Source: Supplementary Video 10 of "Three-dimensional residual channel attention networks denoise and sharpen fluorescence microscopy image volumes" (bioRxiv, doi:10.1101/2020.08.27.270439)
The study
The authors adapt a residual channel attention network (RCAN) to 3D image volumes and test it on denoising and resolution tasks. For one task they train it on fixed, physically expanded cells (expansion microscopy), paired with digitally degraded versions of the same images.

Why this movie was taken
To apply the expansion-trained network to living cells. A live U2OS cell (human osteosarcoma line) expresses fluorescently tagged Tomm20, which labels the outer mitochondrial membrane (mEmerald-Tomm20 in the video caption, EGFP-Tomm20 in the figure legend). Volumes were taken every 10 s by instant structured illumination microscopy (iSIM), deconvolved and passed through the network; the movie shows the network output, not raw data. Grey, brighter means more signal. Top: lateral (XY) maximum intensity projection; bottom: axial (XZ) projection. The printed clock runs from 0 to 190 s, 20 frames. Scale bar length is not given for this movie; bars in the related figure are 5 µm.

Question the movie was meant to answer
What do labelled mitochondria look like, in lateral and axial views and over time, when live-cell volumes are processed by this network?

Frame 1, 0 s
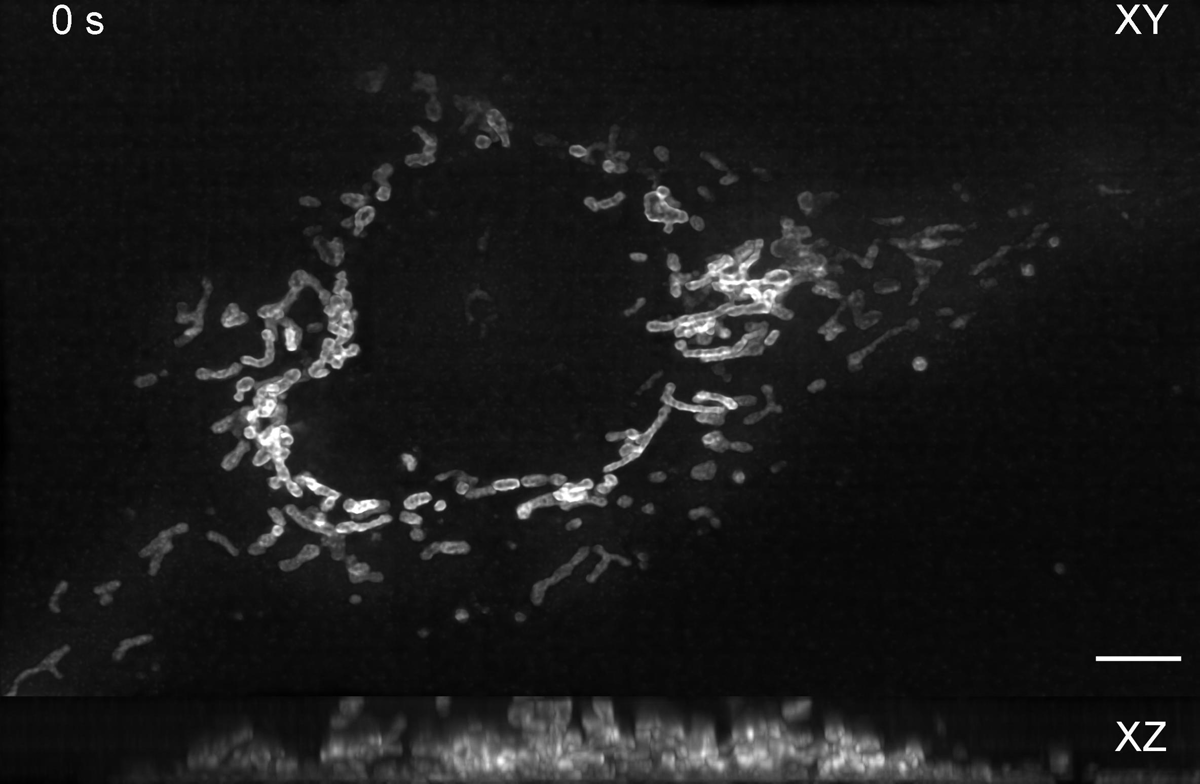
This U2OS cell carries its mitochondria in a perinuclear ring, with more of them strung out into two tapering extensions on opposite sides. The large area almost empty of signal is probably the nucleus, which excludes mitochondria. The faint arc inside it could be a mitochondrion above or below it.

Tomm20 is an import receptor of the TOM complex in the outer membrane, so it outlines each mitochondrion and leaves the interior dark. Many appear as hollow rods or rings, although the network, trained on fixed expanded cells, may sharpen or invent some rims and gaps.

In mammalian cells generally, kinesin and dynein move mitochondria along microtubules, mitofusins fuse outer membranes, and Drp1 divides them. Volumes every 10 s should catch transport, bending and some contacts or splits, testing whether membrane outlines stay coherent from one time point to the next.

At this moment the population is mostly short rods and small rounded bodies, with a few longer or branched tubules, suggesting a rather fragmented network. Mitochondria crowd at two flanks of the nucleus and thin out along the extensions, where many lie parallel to the long axis, probably following microtubules. In XZ, they stack deep around the cell centre and lie in a thin layer toward the edges, as expected for a spread cell.

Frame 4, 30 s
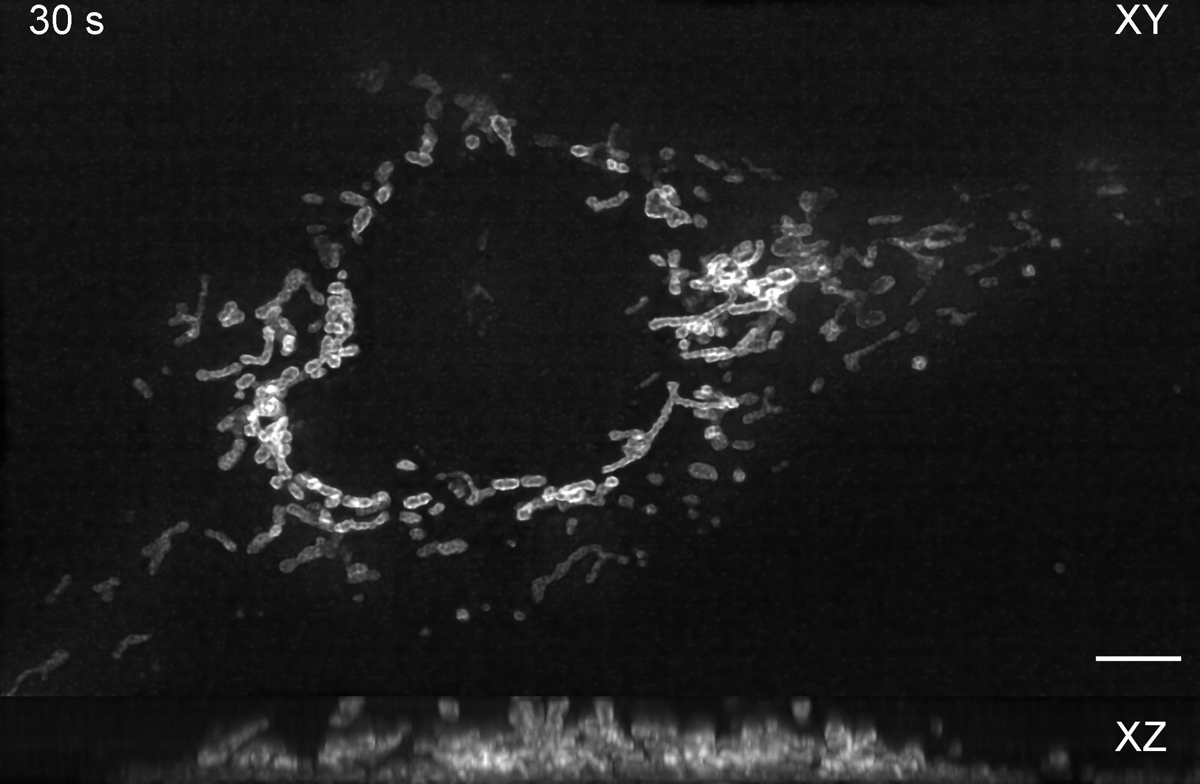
Over these 30 s the cell holds most of its mitochondria in place and moves only a few short distances. Both extensions and the crowded flanks keep their layout, probably because most organelles are tethered or hemmed in and only a minority are being transported at any moment.

One small body beside the nucleus moves about its own length outward to the nearby flank cluster, mostly between 10 and 20 s, then stops. Such a stop-and-go step would fit a motor-driven run, though a passive push is possible. At the opposite nuclear edge a lone body turns from upright to flat, and a neighbouring thin tubule bends into a hook, showing that these membranes flex. The crowded column beside the nucleus pushes a thin, faint process toward the nuclear area at 10 and 20 s and has lost it by 30 s, so the extension is brief.

Below the nucleus, well out from its edge, a dim rod and a small branched tubule meet end to end by 20 s and still look joined at 30 s. This may be contact, overlap or fusion; Tomm20 alone cannot show whether their membranes merged.

The faint arc over the nucleus persists in place, favouring a real structure. Rims sharpening in the crowded column may partly reflect network output.

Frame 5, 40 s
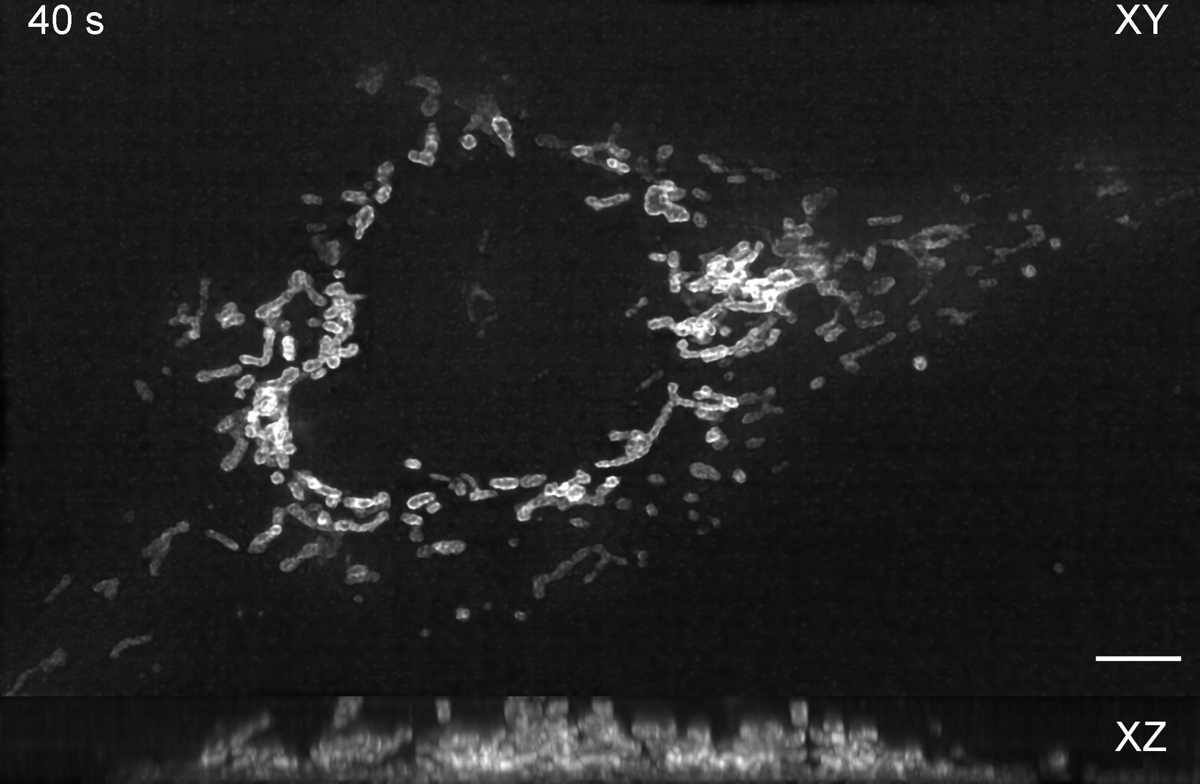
The cell keeps its overall mitochondrial layout, but over these 10 s individual organelles at the nuclear edge reshape quickly. From the upper part of the crowded column beside the nucleus, a thin process now reaches toward the nuclear area. None was there at 30 s, and this one leaves the column higher up than the process seen at 10–20 s, so a different mitochondrion may be involved. The stacked bodies around it have loosened and shifted. A motor could have drawn the process from an existing mitochondrion, as kinesin does in other cells (PMC7478960), though a thin neighbour tilting into view would look similar.

Below the nucleus, the hooked tubule opens out into a thin arm, a small body and a short branch. Its end comes close to the nearby rod without a clear continuous outline, so contact is the most that can be said. Farther out, the dim rod and branched tubule that met by 20 s remain joined, with no sign yet of letting go. In the neighbouring cluster, a long rod gives way to a compact body with an upright piece, by pivoting, overlap or perhaps division. Nearby, a small body closes the gap to a rod and touches it, without evidence of merging.

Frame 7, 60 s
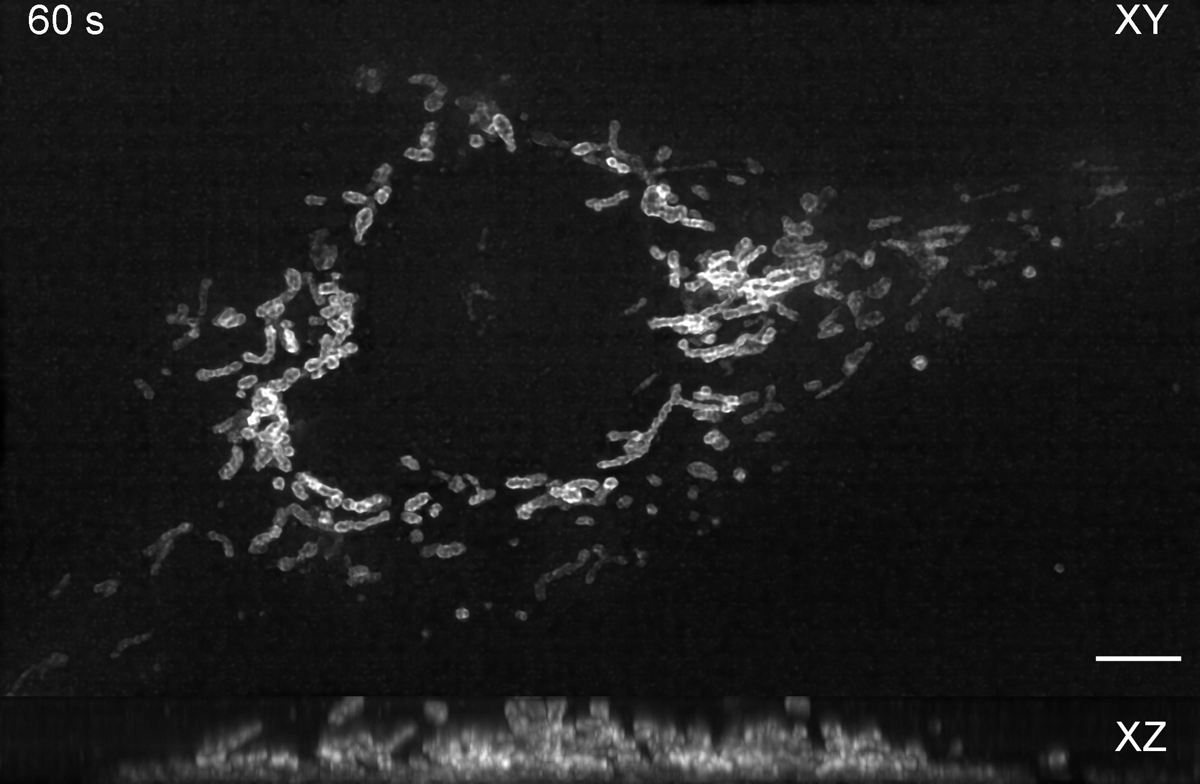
Over these 20 s the cell mainly rearranges how neighbouring mitochondria meet, leaving the perinuclear ring and both extensions in place. At the nuclear edge above the larger flank cluster, a rod comes to lie beside the curled mitochondrion by 50 s and meets its tail end to end by 60 s. This could be docking before mitofusin-driven fusion, or simple overlap in the projection. Just above, a thin thread runs outward from 50 s. Beyond the larger flank cluster, another mitochondrion bends by 50 s and shoots a separate thin thread toward the nucleus by 60 s. Motors pull such tubules in other cells (PMC7478960), so motor pulling is a fair guess for both.

Below the nucleus, two neighbouring rods close their gap and now look like one. The long rod missing from the adjacent cluster at 40 s is visible again, which favours pivoting or overlap over division.

On the opposite flank, the arched tubule parts near its top by 60 s, leaving a rounded body and a separate rod, by Drp1-type division or by part tilting out of view. The thin process noted on that side at 40 s shortens by 50 s and no longer stands out at 60 s. By contrast, the long branched tubule at the lower nuclear edge keeps its form.

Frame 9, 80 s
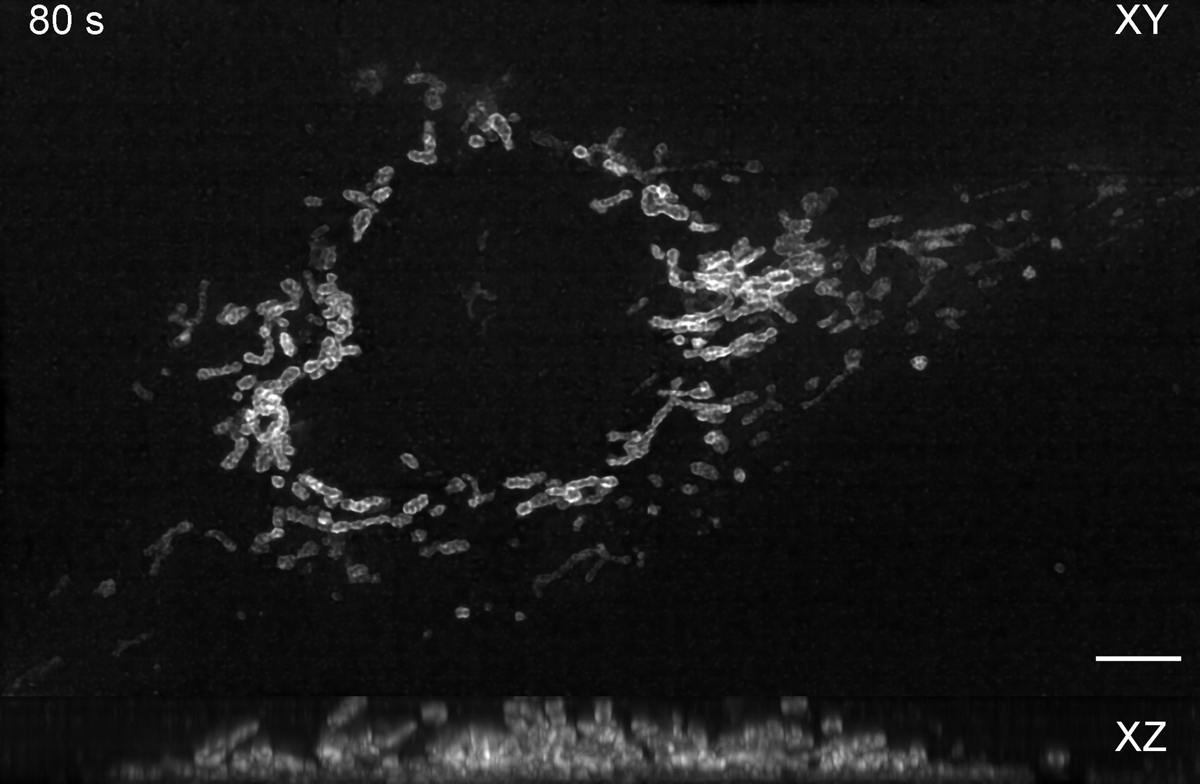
Over these 20 s the cell draws out one mitochondrion into a long thread and makes and breaks contacts between others, while its perinuclear ring and both extensions stay put. Beyond the larger flank cluster, the thread that began at 60 s reaches its greatest length by 70 s, pointing toward the nucleus, while the body it came from rounds up; at 80 s it is beaded and slightly shorter. It passes a small body and stops short of the next branch, so no link is visible. A thin tail on a rounded body is what pulling on a mitochondrion produces in other cells, U2OS among those studied (PMC10998583), so a motor drawing it along a microtubule is a good guess.

At the nuclear edge, the rod that met the curled mitochondrion's tail at 60 s has a gap again by 70 s, wider by 80 s. That weakens the docking-before-fusion reading and favours a brief touch or overlap.

Below the nucleus, a round body meets the end of a rod by 70 s and stays aligned at 80 s. Farther along, a long rod now reaches a small body. Both could be fusion, but contact is enough to explain them.

At the branched tubule's upper tip, a neighbouring rod swings against the stalk by 70 s and lies across it at 80 s, with a thin process emerging on the far side. Two small bodies now sit beside a rod in the cluster, by Drp1-type division or by emerging from beneath it.

The faint structure over the nucleus looks more branched than before, so it is probably a flexible mitochondrion.

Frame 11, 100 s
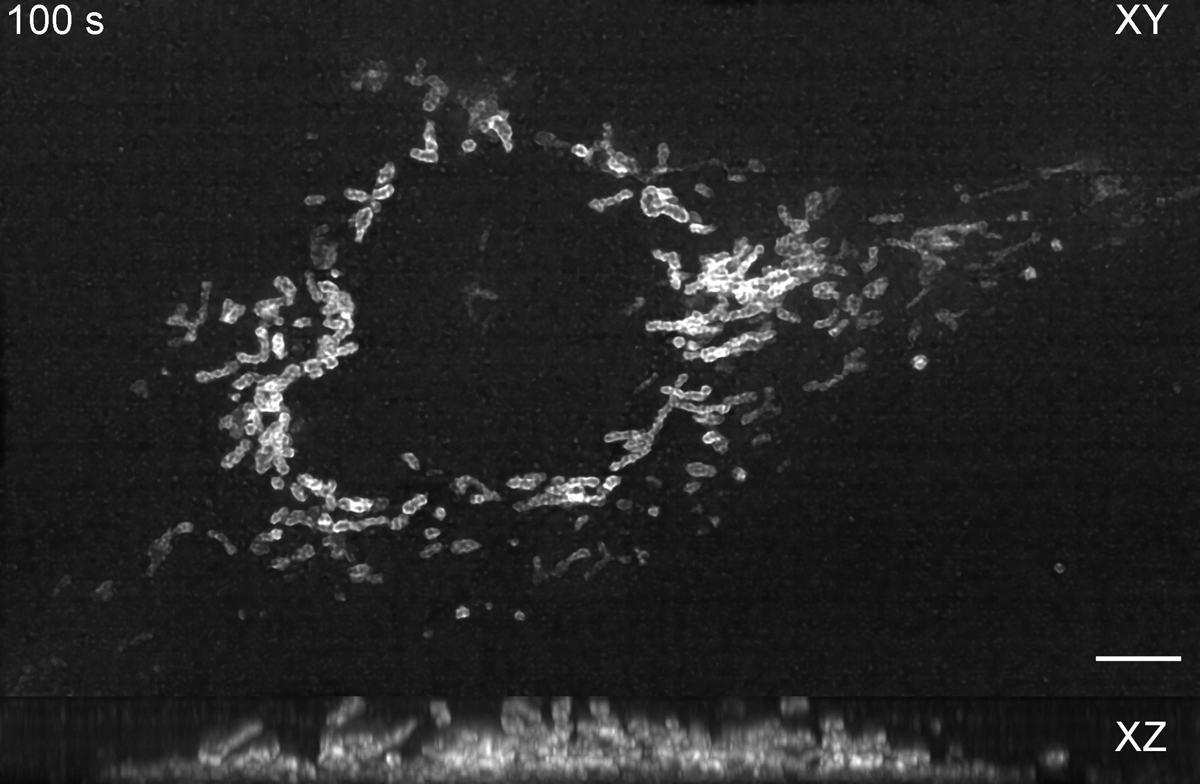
Over these 20 s the cell continues to reshape mitochondria locally, with no net shift of the perinuclear ring. The clearest change is in a thin, branched tubule out beyond the lower nuclear edge. Nearly continuous at 80 s, it shows a gap by 90 s at the place where a rod and a branch met at 20 s, and lies as separate short pieces by 100 s. Drp1-type division would fit that timing, and so would the end of a contact; a stretch dipping out of detection is also possible for so dim an organelle.

The thread beyond the larger flank cluster draws back by 90 s. Its far stretch is gone, and the shorter, thicker remainder now ends against the small body it had passed, still there at 100 s. In other cells a pulled tubule can either retract into its body or break off (PMC10998583); shortening with thickening favours retraction here.

Below the nucleus, a small body separates from the end of a paired rod, while the hooked tubule closes into an arch against its neighbour, perhaps only in contact. At the branched tubule's upper tip, the sideways process is longest at 90 s and shrinks to a blunt knob by 100 s; the stalk holds.

The lower extension has faded gradually to a little over half its starting strength relative to the rest of the cell. Bleaching or poor recovery of dim signal could cause that, so it need not mean mitochondria left.

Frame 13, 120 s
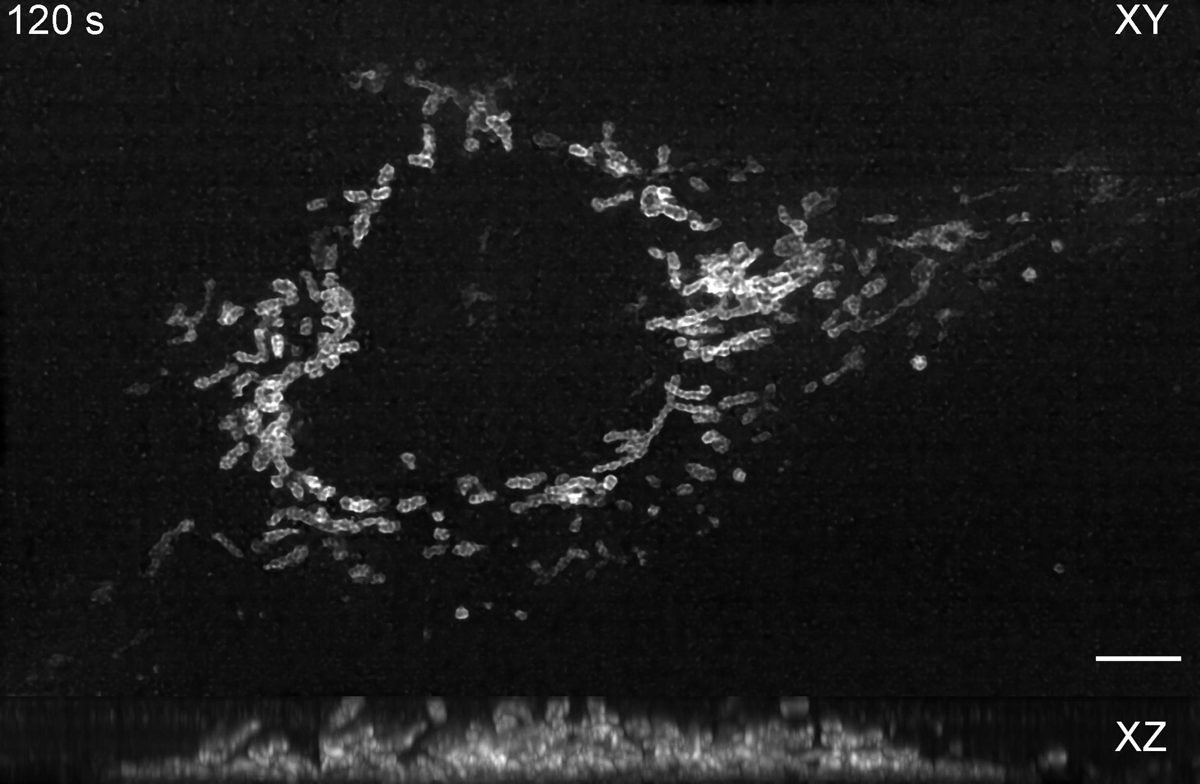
The cell now lengthens a few mitochondria into thin tubules while the perinuclear ring holds its place. At the lower nuclear edge, the branched tubule draws its lower arm out into a narrow tip, mostly by 110 s, toward the rods below. Its stalk and upper fork persist, so the arm seems to stretch rather than the whole organelle moving. Pulling by a motor along a microtubule is a good guess, although tilting into the projection could contribute.

In the extension beyond the larger flank cluster, separate pieces at 100 s give way by 120 s to a long, curved, beaded tubule. Elongation followed by fusion could produce this, but so could end-to-end alignment. Nearby, the mitochondrion that had drawn back its thread lets go of the small body by 110 s and shortens to a stub; both remain, so their join was probably only contact. At the upper nuclear margin, a thin process grows between two groups of mitochondria and nearly bridges them.

The curled mitochondrion's tail and its neighbouring rod stay close, with a dim body between them, but the dip in signal between them is no shallower than at 100 s, so nothing yet suggests fusion. The structure over the nucleus becomes fainter and less clearly branched, so its shape is uncertain.

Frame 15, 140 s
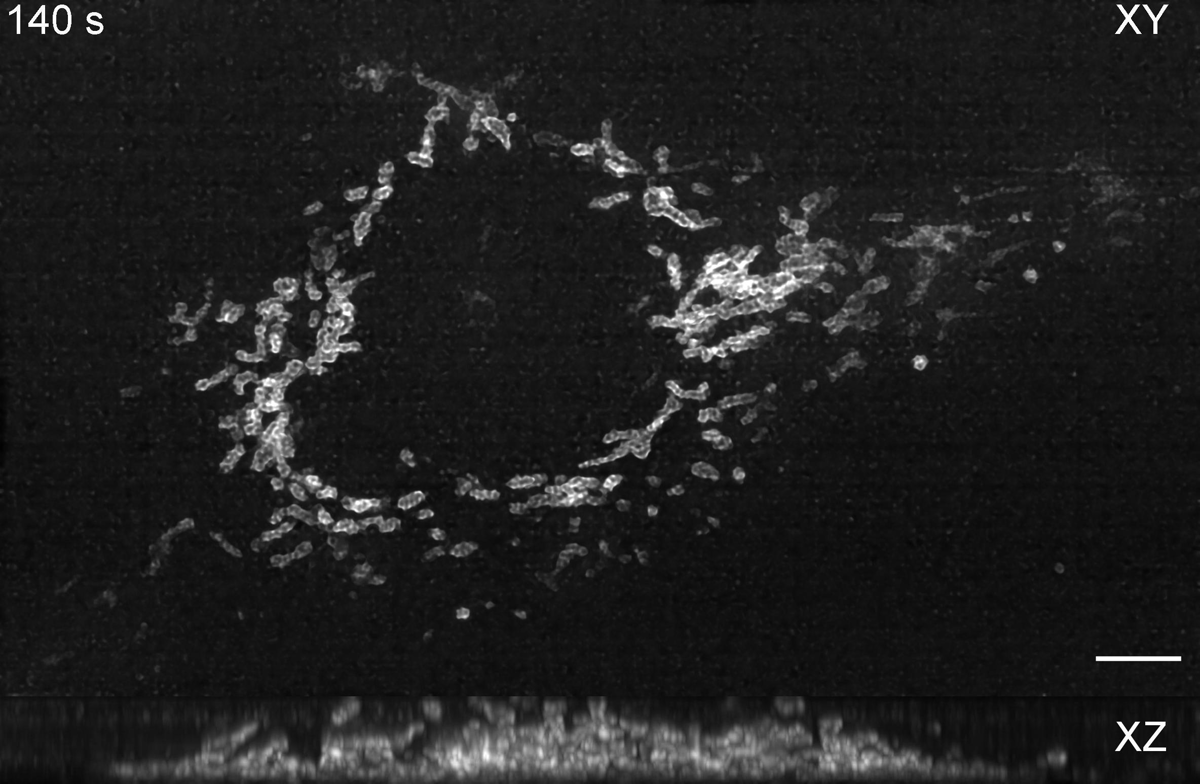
The cell now breaks and reshapes its branched tubule at the lower nuclear edge. The outer arm of its upper fork, continuous through 120 s, parts by 130 s: a short stump stays on the stalk and a separate short rod lies outside it, with a clear gap at 130 and 140 s. Drp1-type division would fit so sudden a break, perhaps helped by tension, although a segment tilting out of view or two overlapped mitochondria sliding apart could look alike. The hooked piece at the top of the fork stays and may only touch the stalk. The lower arm's narrow tip moves farther along the nuclear margin, most of it by 140 s, while its junction with the stalk thickens.

Beyond the larger flank cluster, the long beaded tubule breaks into separate pieces by 130 s, which weakens the fusion reading for 120 s. At that cluster's nuclear side, a small body and a rod that were joined lie apart from 130 s, by division or lost contact. By contrast, the curled mitochondrion's tail and its neighbour draw together at 130 s and look continuous at 140 s, so fusion becomes more plausible though unproven.

The opposite column again sends a thin process toward the nuclear area, short at 130 s and long at 140 s. It leaves the column higher up than the earlier ones, so it may belong to another mitochondrion.

